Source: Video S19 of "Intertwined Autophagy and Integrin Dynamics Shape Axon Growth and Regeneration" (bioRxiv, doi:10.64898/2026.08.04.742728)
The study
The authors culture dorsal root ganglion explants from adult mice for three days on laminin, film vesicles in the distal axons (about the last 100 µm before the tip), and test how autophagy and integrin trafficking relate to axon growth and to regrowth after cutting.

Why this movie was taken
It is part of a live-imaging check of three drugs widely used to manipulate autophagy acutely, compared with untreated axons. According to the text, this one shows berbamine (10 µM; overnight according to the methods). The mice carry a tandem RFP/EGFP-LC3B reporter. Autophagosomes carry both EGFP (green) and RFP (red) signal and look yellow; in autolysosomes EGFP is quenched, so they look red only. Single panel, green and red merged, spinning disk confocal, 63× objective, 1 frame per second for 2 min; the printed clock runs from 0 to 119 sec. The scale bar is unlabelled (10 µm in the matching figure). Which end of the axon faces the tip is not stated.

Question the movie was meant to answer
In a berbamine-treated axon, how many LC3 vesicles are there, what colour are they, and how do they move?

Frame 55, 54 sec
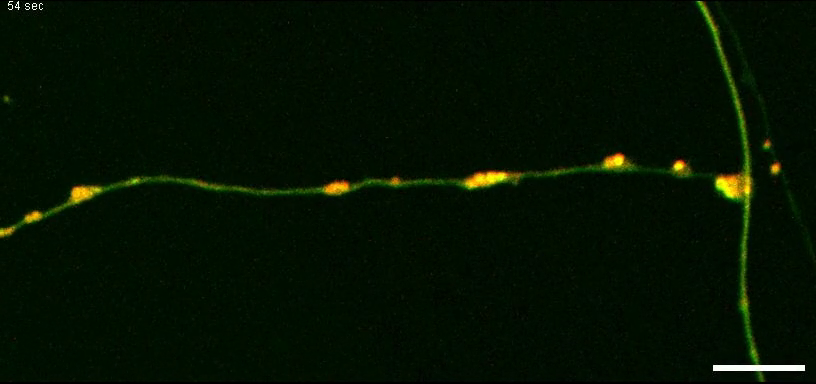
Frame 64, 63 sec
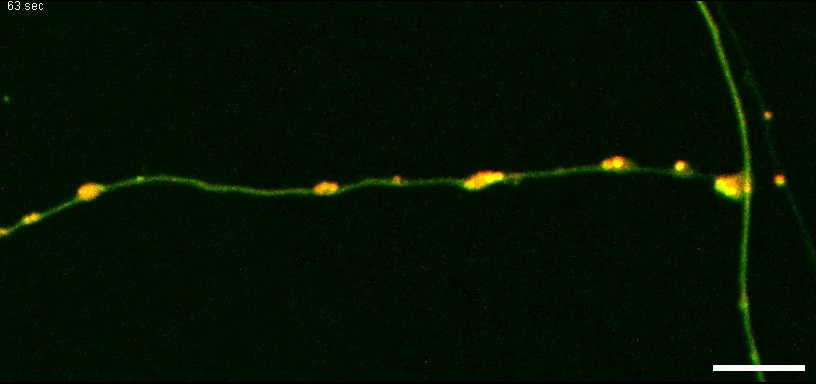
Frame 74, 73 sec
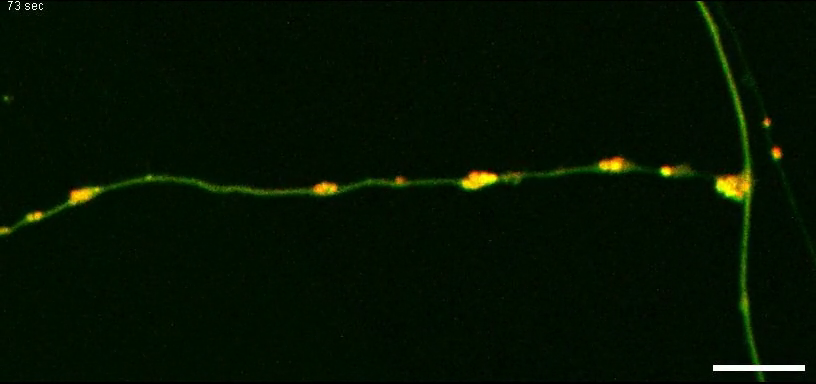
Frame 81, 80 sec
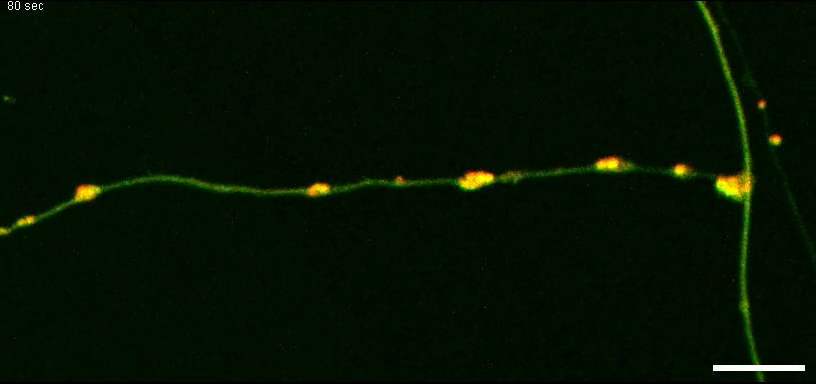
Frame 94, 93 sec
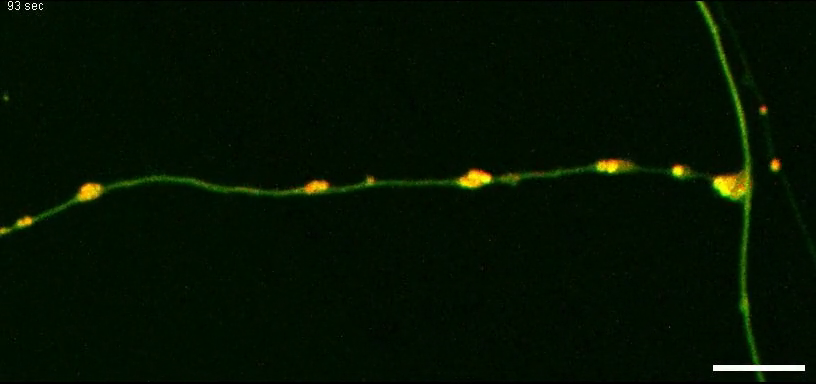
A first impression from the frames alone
A tiny EGFP-positive LC3 vesicle reverses and runs fast, apparently past a stalled large body. Seen: a tiny vesicle that had crept toward the junction for over a minute reverses and moves outward at about 1.5 µm per second, reaching the large body. A similar vesicle emerges beyond it at the same speed; taking them as one vesicle is an inference. This is faster than the roughly 0.5–1 µm per second typical of neuronal autophagosomes elsewhere. Inference: the microtubule track is open, and either acidification is not needed for fast movement or this is another LC3-bearing carrier, such as an endosome-type vesicle. The abrupt change from slow creep to a fast run suggests motor switching or release from a tether.

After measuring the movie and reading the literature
Small autophagy vesicle apparently speeds past stalled cluster
In one nerve fibre treated with berbamine, one small vesicle drifted slowly toward the fibre tip for about a minute, then reversed and ran toward the cell body at about 1.6 micrometres per second, and most likely passed a large stalled cluster without stopping.

What is missing comes first. There is one berbamine movie and one event in it, no marker or pH readout, and a blind constant-speed detector did not beat its shuffled control. The finding is therefore a described event, not a rate or a drug effect.

The event itself is there. A small vesicle moves right at 0.07 µm/s net for nearly a minute, turns at frames 76-77, and runs left at 1.6 µm/s, with steps of 1.0-2.0 µm/s. Frame by frame it is visible in both colours, at about 8.8 noise SD in red and 8.6 in green. It meets a large body at frame 80, is hidden at frame 81, and a punctum appears on the far side at frame 82, within 0.7 µm of the extrapolated position. I put one vesicle at about 90%. A weaker, greener spot at frame 88 suggests passage of a second body pair, at about 60%.

Fig 8A shows this axon with its tip at right: the slow phase is net anterograde and the run retrograde. The kymograph there contains the slow track and faint fast segments on both sides of the body, so the authors plotted the event without describing it. Figs 2, 6, 7, 8 and 9 and Table S1 report numbers, colours, direction classes or growth; I found no speeds.

The interpretation is partly supported. A clear track past the body follows if it is one vesicle. Excess speed does not: published averages include pauses or net motion, and two control axons contain runs fitting 2.0 and 1.6 µm/s. Those control runs are mainly red, and none of the five segments measured in three other movies is as green as this one. That counts against calling this wholly ordinary. It also fits the simplest reading, that berbamine changes the colour of vesicles (85% yellow against 38%) but not their ability to run. One event cannot decide between this and another LC3 carrier. Motor switching, tether release and the role of acidification are untested.

The nearest paper opened, PMC10304398, describes reversals of axonal LC3 vesicles by opposing motors. What remains new is one yellow vesicle running past a stalled cluster under berbamine. More berbamine axons, with raw channels and a late-endosome marker, would settle it.

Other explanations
1. Two vesicles, one absorbed and another released. For: hidden for one frame; body saturation hides small gains or losses. Against: matched timing, position and brightness; printed kymograph. About 10%.
2. A non-autophagosomal LC3 carrier (endosome or amphisome type). For: small, fast, not quenched; newly formed axonal endosomes are often not acidic. Against: carries both reporters like the stalled yellow bodies. About 30%; compatible with the best explanation and not separable without markers.
3. Berbamine itself makes fast runs yellow by blocking maturation, without changing movement. For: yellow share 85% against 38% in control; this run is equally red and green, control runs are red. Against: nothing measured; one event only. About 50%, compatible with the best explanation.
4. Berbamine causes the fast movement. Against: fast runs in two control movies and rapamycin. About 5%.
5. Noise or compression. For: blind detector not above its shuffled null. Against: visible frame by frame in both colours, smooth track, and in the authors' kymograph. About 2%.

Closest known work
Nearest: PMC10304398 (opened). Axonal EGFP-LC3 vesicles reverse and pause, explained by kinesin and dynein on the same vesicle. Same: direction switching of axonal LC3 vesicles. Differs: LRRK2 neurons, no berbamine, passing of a stalled body not found in passages read.
PMC11134632 (opened): LC3 vesicles in rat optic nerve, 85% of movers retrograde, average 0.46 µm/s. Same cargo and bias; no run speeds.
PMC11455771 (opened): RFP-LC3 retrograde 0.23 µm/s, from net displacement.
PMC12005423 (opened): axonal autophagosomes nearly all acidic, newly formed endosomes often not. Bears on identity.
PMC9768381 (opened): nearly all axonal LC3 organelles carry LAMP1 and Rab7.
PMC5833711 (opened): berbamine blocks autophagosome-lysosome fusion without changing lysosomal pH in cancer cells; no transport.
Left as new: one yellow LC3 vesicle running at 1.6 µm/s, apparently past a stalled cluster, under berbamine. Ten title-and-abstract searches of open papers found no such description; that is a limited search.

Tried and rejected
Speed as unusual for LC3 vesicles: rejected.
Control runs as equivalent: narrowed; they are red-dominant.
S13 as a control case of passing a stationary vesicle: withdrawn; its track merges with that vesicle around frames 107-111, so identity across it is unclear. S17's run does cross a bright stationary punctum near x=232 without stopping: 1 of 2 controls.
Blind detection as proof of significance: failed against shuffled controls.
Fusion with or exit from the body: no lasting step, limited by saturation.
Not run or not possible: repeat in other berbamine axons, separate raw channels, pH, Rab7/LAMP1 or motor labels, size against speed (one event).

